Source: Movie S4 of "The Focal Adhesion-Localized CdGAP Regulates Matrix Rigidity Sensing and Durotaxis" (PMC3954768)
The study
The authors use siRNA to deplete cdGAP, a focal adhesion protein that inactivates the GTPases Rac1 and Cdc42, in human U2OS osteosarcoma cells. They film the cells on fibronectin-coated silicone (PDMS) gels of different stiffness to study how cells respond to the rigidity of the surface.

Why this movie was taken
It is one of four random-migration movies (control or cdGAP siRNA, on soft or hard PDMS). Here the cells were treated with cdGAP siRNA (2), one of two independent siRNAs, and plated on hard PDMS (about 1 MPa; the soft gel is about 1 kPa). Imaging began about four hours after plating, in serum-containing medium at 37°C. Single-panel phase contrast, 10X objective, no fluorescent marker. One image every 10 min; 71 frames in the file, played at 10 frames per second. The methods give 16 h of imaging, longer than 71 frames would cover. No clock or scale bar is visible in the frames supplied.

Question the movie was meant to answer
What shapes do these cells take on the hard surface, and how do their shape and position change over time?

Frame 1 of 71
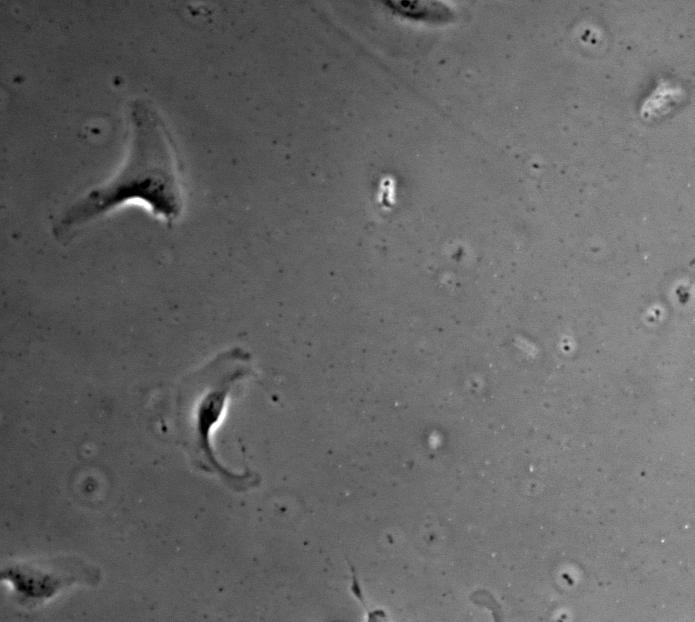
These are human osteosarcoma cells crawling singly on stiff, fibronectin-coated silicone. Integrins grip the fibronectin and gather into focal adhesions, which connect to contractile actomyosin bundles. Rac1 drives branched actin that pushes out broad lamellipodia, Cdc42 helps set where the front forms, and myosin pulls the rear in. cdGAP normally sits at adhesions and switches off both GTPases, so its depletion should leave them active longer or over more of the edge, though this movie has no readout of their activity. The test is how such cells shape themselves and move when the surface resists their pull.

About four hours after plating, the cells have already attached, spread and become asymmetric. One cell is a crescent, with a thin lamella fanned along its convex side and its thick body, probably holding the nucleus, against a smooth concave edge. That suggests a front and a rear, with the inward-curved edge probably under tension between anchored tips. A larger cell is three-cornered, its thick body beside another concave edge and two long arms reaching away, so it may be pulling in competing directions. Cells are sparse and much of the gel is free of them, so contacts should constrain these two little. Direction of travel can't be read from one frame, and without the control movie neither shape can be credited to cdGAP loss.

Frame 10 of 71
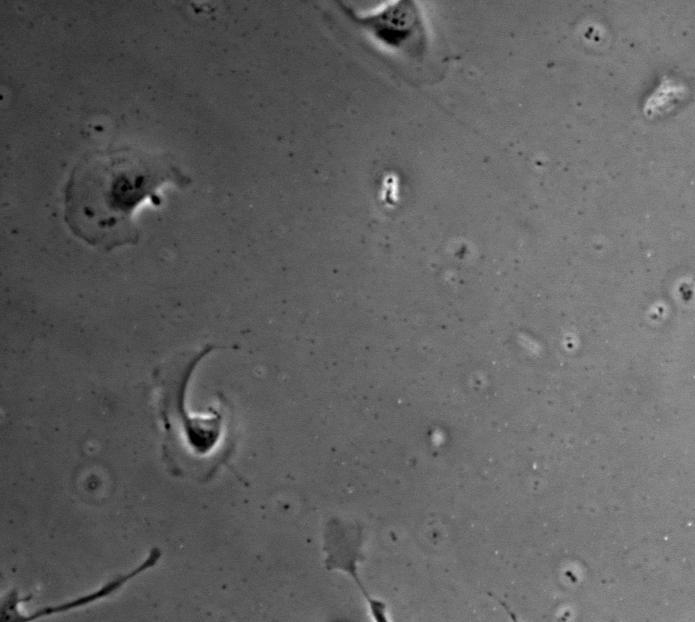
Over these 90 minutes the cells remodel vigorously but travel little. In the formerly three-cornered cell, the arms are withdrawn and replaced by one broad, thin lamella, which then sweeps around the body in one direction through almost a full turn, with the concave rear and its short tail swinging round opposite it. Actin assembly is therefore probably advancing sideways along the edge as one flank of the lamella grows and the other retracts, so polarity persists while its direction does not. Excess Rac1 activity could favour this, but the movie cannot show it.

The crescent cell's thick body slides to one tip, then back past the middle to the other, where a lamella now surrounds it and only a thin arc marks the old span. Its convex side advanced only slightly, so my front-rear reading predicted travel poorly. Below, one cell spreads a flat sheet at the end of a thin stalk, while its neighbour's body backs toward the field's edge, so its former broad arm is drawn out into a long process with a knobbed, still-attached tip. Shapes therefore differ widely.

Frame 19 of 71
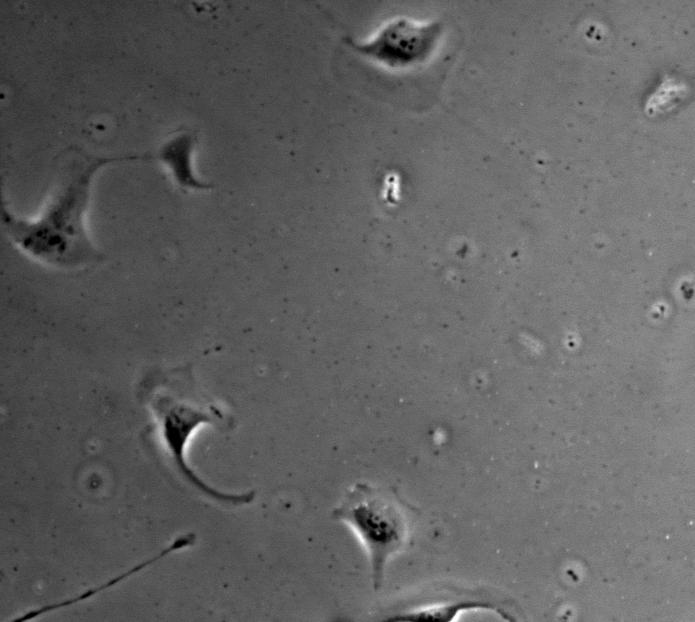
The upper-left cell now breaks its single front into competing ones, which weakens my earlier idea that polarity persists while only its direction turns. Its broad lamella narrows into a C whose two horns lengthen, then thin to stalks ending in spread tips, as the body moves the opposite way. The spread tips suggest local protrusion and firm adhesion, not just passive tails. A second concave edge then appears, the lower arm is drawn in within about 20 minutes, and the upper tip stays attached by a thread, so adhesions probably release one at a time.

The crescent cell leaves a beaded membrane trail where its old arc retracted, briefly becomes a spindle with its concavity filled, then shifts its body to the opposite end and draws out a new curved tail.

Other cells keep one front. The stalked cell travels more productively: its sheet leads, the body follows up the stalk over roughly an hour, and a short tail remains. A cell entering from the top advances behind a single broad lamella. The knobbed process thins and advances slightly.

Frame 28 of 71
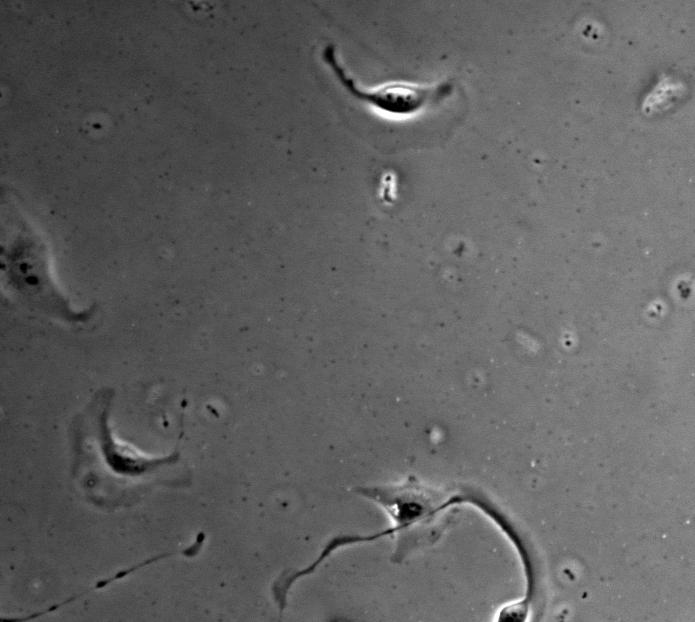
The cells now travel further, and they do so when one convex front dominates. The top cell first pulls its body back, then draws it forward behind a broad, thin lamella, trailing two horns from a concave rear. The crescent cell thins its tail to a thread and loses it within about an hour, while its lamella turns and the body follows, leaving beaded membrane strands. This restores some credit to my front-rear reading: the concave edge marks the rear once one flank lets go.

The upper-left cell's threadlike arm thickens again before withdrawing over roughly 40 minutes, so a thread need not mean imminent detachment. Cytoplasm probably flowed back along it while its tip stayed anchored.

A cell entering from below meets the formerly stalked cell. Its body slides away along its own arc, drawing out a long tail that lies across its neighbour, which loses its stalk and spreads along a new axis. Contact may have redirected both, but the body was already shifting by about the time they touched.

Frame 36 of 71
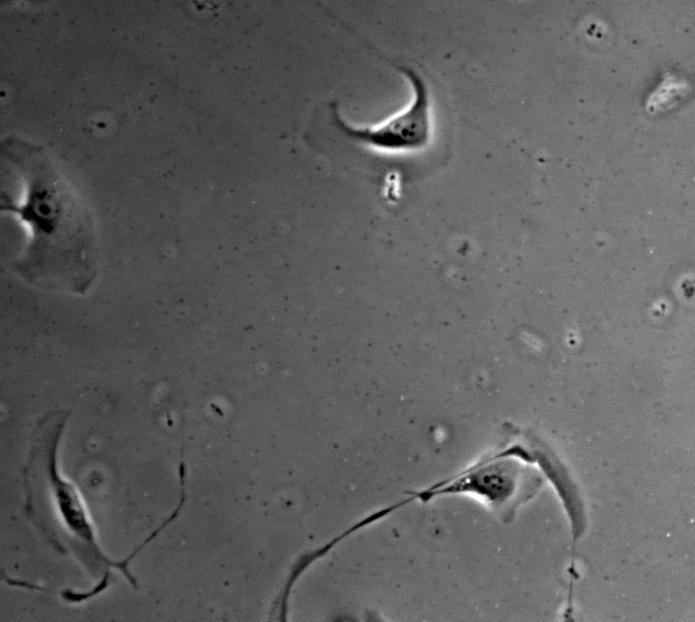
The cells show that front and rear can be rebuilt separately. The top cell withdraws its long horn and fills in its concave rear over about 40 minutes, then opens a new concavity and regrows two horns, all while its lamella keeps pushing the same way. The front therefore persists, but the nucleus gains only about half as much ground as in the previous interval, probably because the rear repeatedly re-anchors. By contrast, the cell at the field's edge reverses: it pulls in its tail within about 30 minutes and fans a broad lamella on that same side, trailing a narrow stalk.

The lower-left cell, the former crescent, advances while one anchored horn is drawn into a long thread, so rear release still lags behind protrusion. The thread's branch point lies where the neighbour's knobbed process, now retracting, touches its edge, so part of that branching may belong to the other cell.

In the contacting pair, one cell's body leaves the field. Its wavy tail straightens, suggesting rising tension, while the arc left behind shifts outward and widens, joined to the departing side only by a thread. Protrusion probably continues far from the body. The neighbour moves along that tail into the arc, perhaps guided by it, although phase contrast cannot separate their overlapping membranes.

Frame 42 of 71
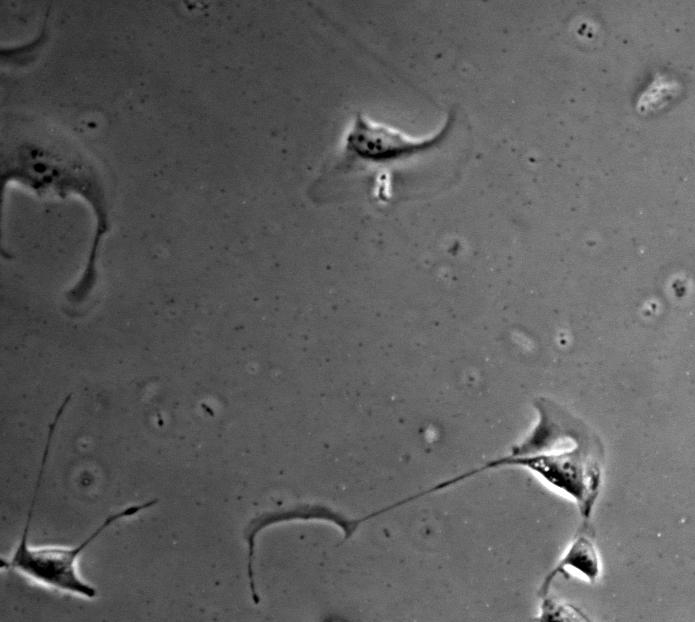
The cells mostly turn rather than advance over this hour, and they do it by closing one rear and opening another. The cell at the field's edge fills its concave side within about 30 minutes, spreads out, then opens a new concavity roughly a quarter turn away with two trailing horns. Its front must have been reassigned, and one horn still ends in a spread tip, probably a firm adhesion site. The top cell fills and reopens its concavity again with little net travel until its body slides to one end in the last 10 minutes, supporting repeated rear re-anchoring.

The lower-left cell's body slides toward one end, and its old lamella collapses into a beaded arm, leaving a compact body held by thin arms.

In the contacting pair, the tail's far end draws into view with no thick body and broadens into a small crescent. From the opposite side a compact cell comes up from below, and a fine thread joins it to the arc's lower tip as it approaches. It is therefore most likely the body that left earlier, returning along its own thread, and the arc, tail and distant crescent are probably outlying parts of that one cell. The crescent is reshaping itself far from that nucleus. The granular neighbour's body meanwhile moves into the old arc, where the two bodies meet.

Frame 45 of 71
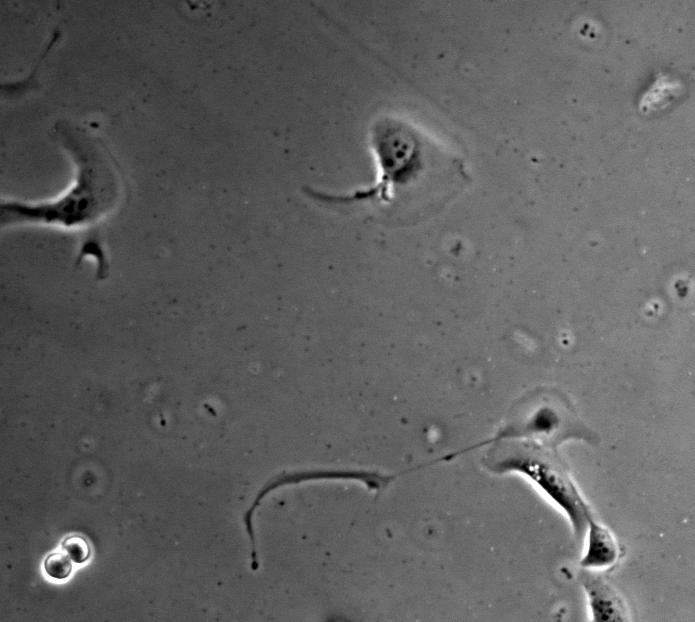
The lower-left cell has most likely divided. Within 10 minutes it lets go and rounds up, swinging toward its one remaining arm, the long upper one, as if that arm's tension pulled it in. Ten minutes later a pair of smaller round lobes, probably its daughters, lies back near the starting place, so it was barely anchored. Rounding to cleavage this fast suggests mitosis had already begun, so the collapse I described last time was probably mitotic preparation rather than migration.

The top and field-edge cells each fill one concavity, open another and turn their broad lamella about a quarter turn. The top cell's front therefore isn't as fixed as I argued. The field-edge cell leaves its old lower horn as a small arch, apparently cut off or joined only by a thin strand.

In the contacting group, the thread now runs to a sheet with a small dark mound, distinct from the granular neighbour, which slides toward the compact cell below. The mound could be a nucleus or just piled cytoplasm. The distant crescent keeps lengthening.

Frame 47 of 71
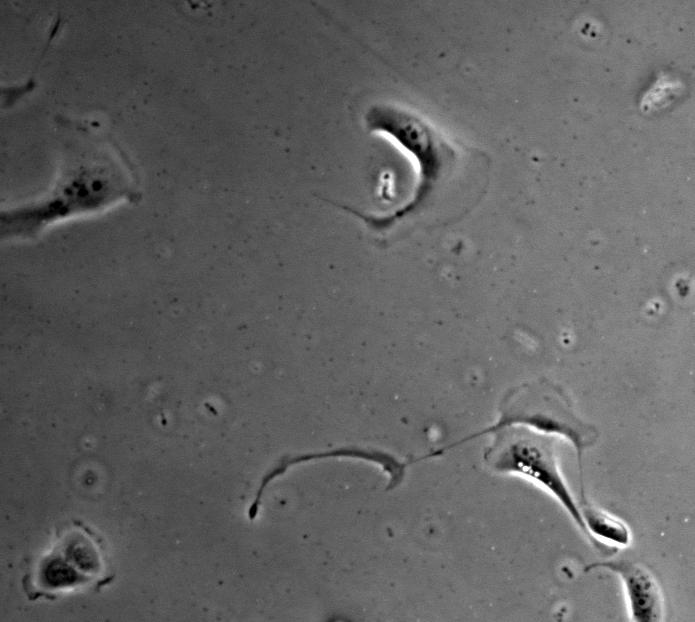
The lower-left pair now behaves as daughters leaving mitosis, which strengthens the division reading. Within 10 minutes thin patches of membrane appear around the round lobes, and 10 minutes later both have flattened, still pressed together, with small ruffled protrusions mainly at their outer corners. Integrin adhesion and actin-driven spreading are probably restarting away from the shared border.

The top cell carves a deep concave rear, its body bending along the new arc while its lamella creeps outward and its old tail thins to a thread. Contraction at the rear probably outpaces protrusion here.

The field-edge cell's small arch was not cut off, as I suggested: a strand joins it to the cell, it straightens, then it is pulled in within 20 minutes.

In the contacting group, the dark mound flattens into a thin arc behind a fanned lamella, favouring piled cytoplasm, though a flattened nucleus remains possible. The distant crescent now draws in its lower tip while its convex edge advances, so local protrusion and retraction continue far from any clear nucleus.

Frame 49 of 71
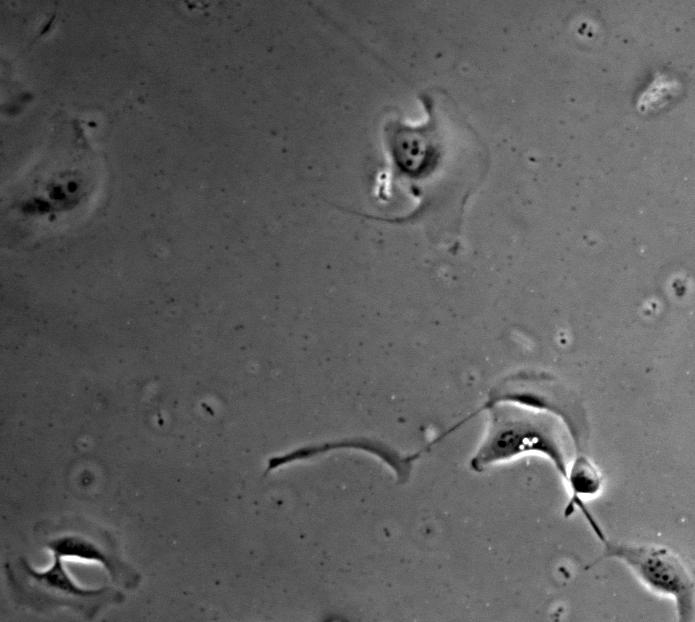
The lower-left daughters now polarize away from each other, which strengthens the division reading. A narrow gap opens along their shared border within 10 minutes. Ten minutes later each has a concave inner edge and a thin lamella facing outward, with a slender bridge still joining them near one end. The bridge could be a midbody remnant or simply lingering adhesion. The crescent shape therefore reappears soon after cleavage, with the sibling contact probably favouring a rear on that side.

In the contacting group, the compact cell rounds into a ball and shifts toward the fanned sheet as the thread between them shortens, so tension in that thread probably helped pull it. It then loses some roundness without cleaving, which makes detachment a better guess than mitosis for now. The granular neighbour's body slides the opposite way and deepens its own concave edge.

The top cell's concave rear largely fills as membrane spreads around its nucleus, so the contraction I inferred there was short-lived. The field-edge cell also flattens and rounds out. The distant crescent pulls in its far tip steadily over the 20 minutes while its thread to the sheet stays taut.

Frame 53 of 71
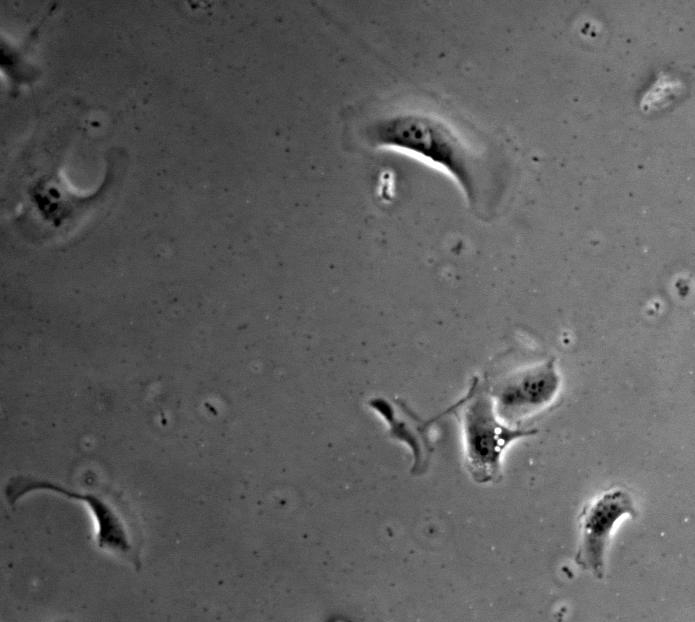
The cells now resolve into clear fronts and rears. The lower-left daughters move apart, each led by its convex lamella, and the bridge stretches into a thread that still reaches the upper daughter after 30 minutes, when its sister has already left the field. Ten minutes later the thread is gone and the upper daughter's body has slid to one end, drawing out a curved tail, so losing that tether may have freed it.

The balled cell re-spreads along the fanned sheet, and its nucleus, nucleoli visible, travels into it without cleaving. Sheet and ball were therefore probably one cell, the dark mound piled cytoplasm, and the distant crescent that cell's outlying tail. Its thread to the cell below detached first, perhaps freeing tension to pull the body forward. The distant crescent contracts into a small piece with no evident nucleus, its thread apparently no longer joined to the sheet in the last frame, so it may by now be an anucleate fragment.

The top cell briefly holds two opposed concavities, then fills one and joins its lamellae into a single crescent front. The field-edge cell opens a new concavity within the last 10 minutes.

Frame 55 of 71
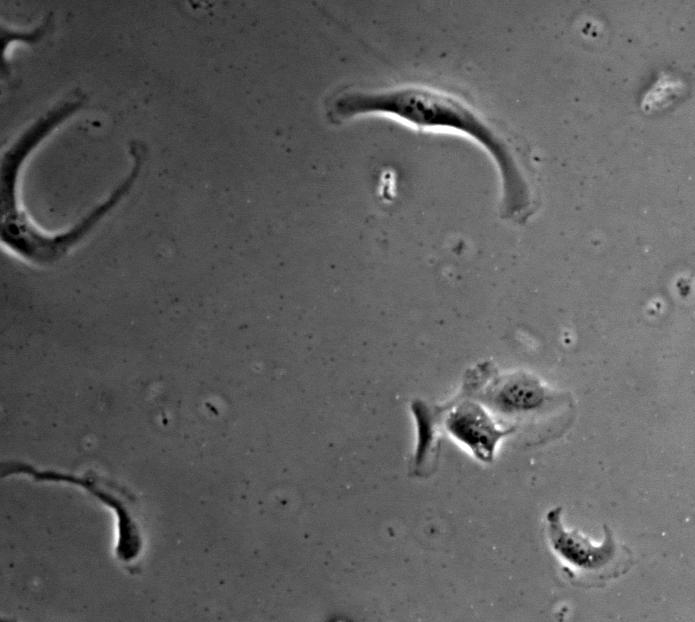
Rear contraction now outpaces lamella growth in several cells, pulling fans into arcs. The top cell's nucleus and body advance over 20 minutes while its broad convex lamella narrows and its two ends push apart, leaving a long bow with ruffled tips. Protrusion has probably shifted to the ends, leaving one short thread holding the middle of the rear. The field-edge cell's concavity deepens into a U as its body moves away between two arms whose tips stay nearly in place, so anchorage persists while the cell stretches. The lower-left daughter's lamella shrinks and its tail thins.

In the contacting group, the upper cell replaces a smooth edge with a broad lamella on that side. The small crescent approaches the pair as its thread shortens, with a thin sheet leading and a concave rear. If it is anucleate, its polarity is local, though thread tension may also pull it. The separate cell below fills its concavity within 10 minutes, then opens another about a quarter turn away.

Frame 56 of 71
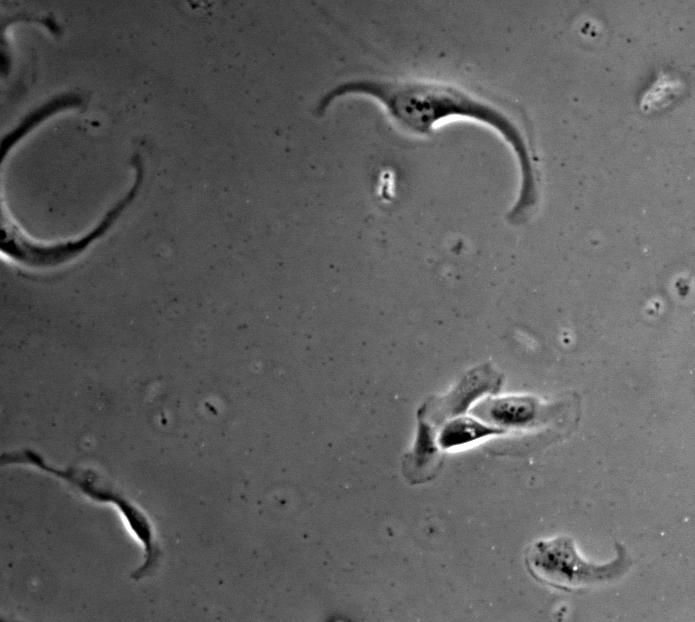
The cells now pull in one extension while building another, so protrusion and contraction act on opposite parts of the same cell within 10 minutes. The separate lower cell absorbs one horn, its body shifts to that side behind a fresh thin lamella, and the other horn remains as a curved tail.

The top cell's tips thin into hooks and lose their ruffles, so the shift of protrusion to its ends that I proposed was short-lived. Its body bulges back into the concavity where the thread had held it, leaving two unequal arcs. The field-edge cell's body keeps leaving between arms whose tips stay nearly in place. The lower-left daughter's body slides back from its tip, which extends a slender process.

In the contacting group, the granular cell contracts into a teardrop as the patch above it spreads into a sheet reaching the small crescent, which fans a lamella at its lower end. The two now look continuous, weakening my fragment reading, though overlap is possible.

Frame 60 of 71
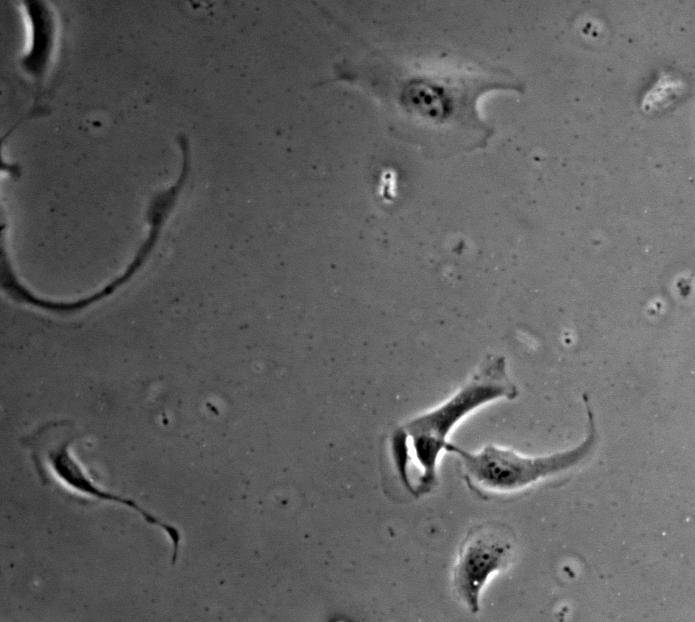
The cells release stretched arms and rebuild fronts, so long bows prove to be temporary shapes. The top cell's longer arm shrinks to a knob on a thread and is absorbed within about 30 minutes as thin lamella spreads around its nearly stationary nucleus. A small new concavity then opens at one end. The field-edge cell's upper arm balls at its tip before being drawn out of view, while its other arm reaches outward and swells locally, so those anchors were less lasting than I implied.

Bodies travel more where one arm yields: the separate lower cell absorbs its horn and turns behind a fresh lamella, while the daughter's body moves toward its opposite end, reversing its earlier slide and leaving a beaded tail.

In the contacting group, the nucleated cell withdraws to a thin link, probably under tension. The patch thickens into an arm apparently continuous with both crescent and granular body, further weakening my fragment reading, though overlap could still join their outlines.

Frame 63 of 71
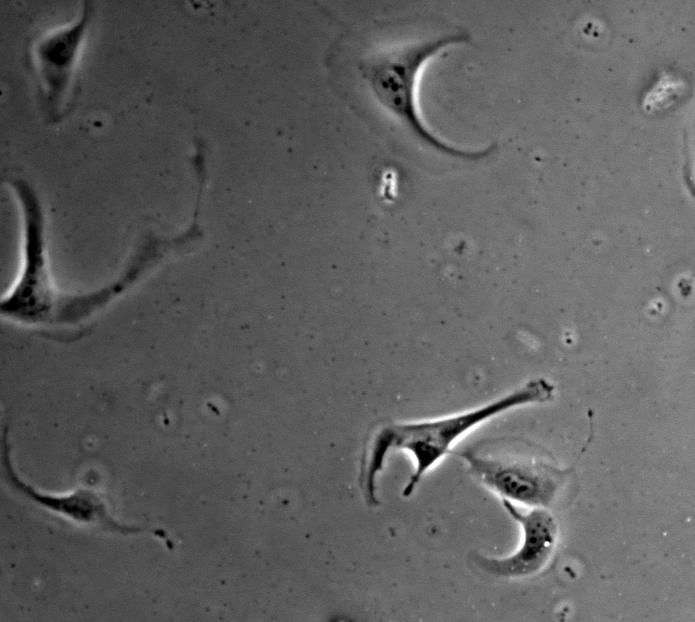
The lower cells meet and then hold fronts facing away from each other, consistent with contact inhibition of locomotion. The separate cell advances lamella-first and is touching the nucleated cell within about 20 minutes. By then its lamella, which had faced that cell 10 minutes before, already fans from the opposite side, so its front reversed within one interval of contact. Ten minutes later it is a crescent with one horn still at the contact. The nucleated cell meanwhile fans a lamella from its opposite edge and thins its tail to a beaded thread. Both cells turned like this without contact, so touch need not be the cause.

Beside them, the link between the lower tips of the crescent and granular body parts in the last 10 minutes and the granular tip recoils, so it was probably under tension. The two still join above, which favours one cell without excluding overlap.

The top cell's small concavity widens into a deep rear as its nucleus moves away behind a lamella. The field-edge body returns along its arm, which thickens while its far tip thins, so that arm was a path, not only a trailing rear.

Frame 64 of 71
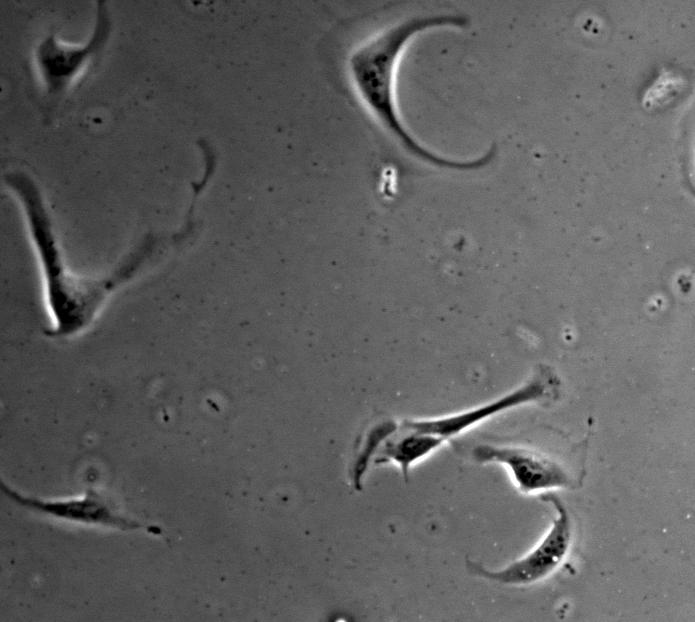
Contraction between anchored ends dominates this interval. The top cell's nucleus moves further from its concave rear while both horn tips hold nearly still, so the rear deepens into a long bow. Its lamella narrows, so the front is probably being pulled thin faster than it is pushed out.

The field-edge body shifts onto its arm, and its curved side snaps almost straight within 10 minutes, as if an adhesion there gave way. The arm's far tip, thinning before, thickens into a small arc, so it was not simply being abandoned.

In the contacting group, the granular body pulls its lower tip into a spike and becomes a compact spindle with its own outline beneath the long arm, whose far tip fans out. This favours overlap over my one-cell reading. The nucleated cell contracts, its link toward that body fades and the freed end blunts. The cell below slides away with its horn still near the contact, which fits contact inhibition, though the nucleated cell's front barely advances.

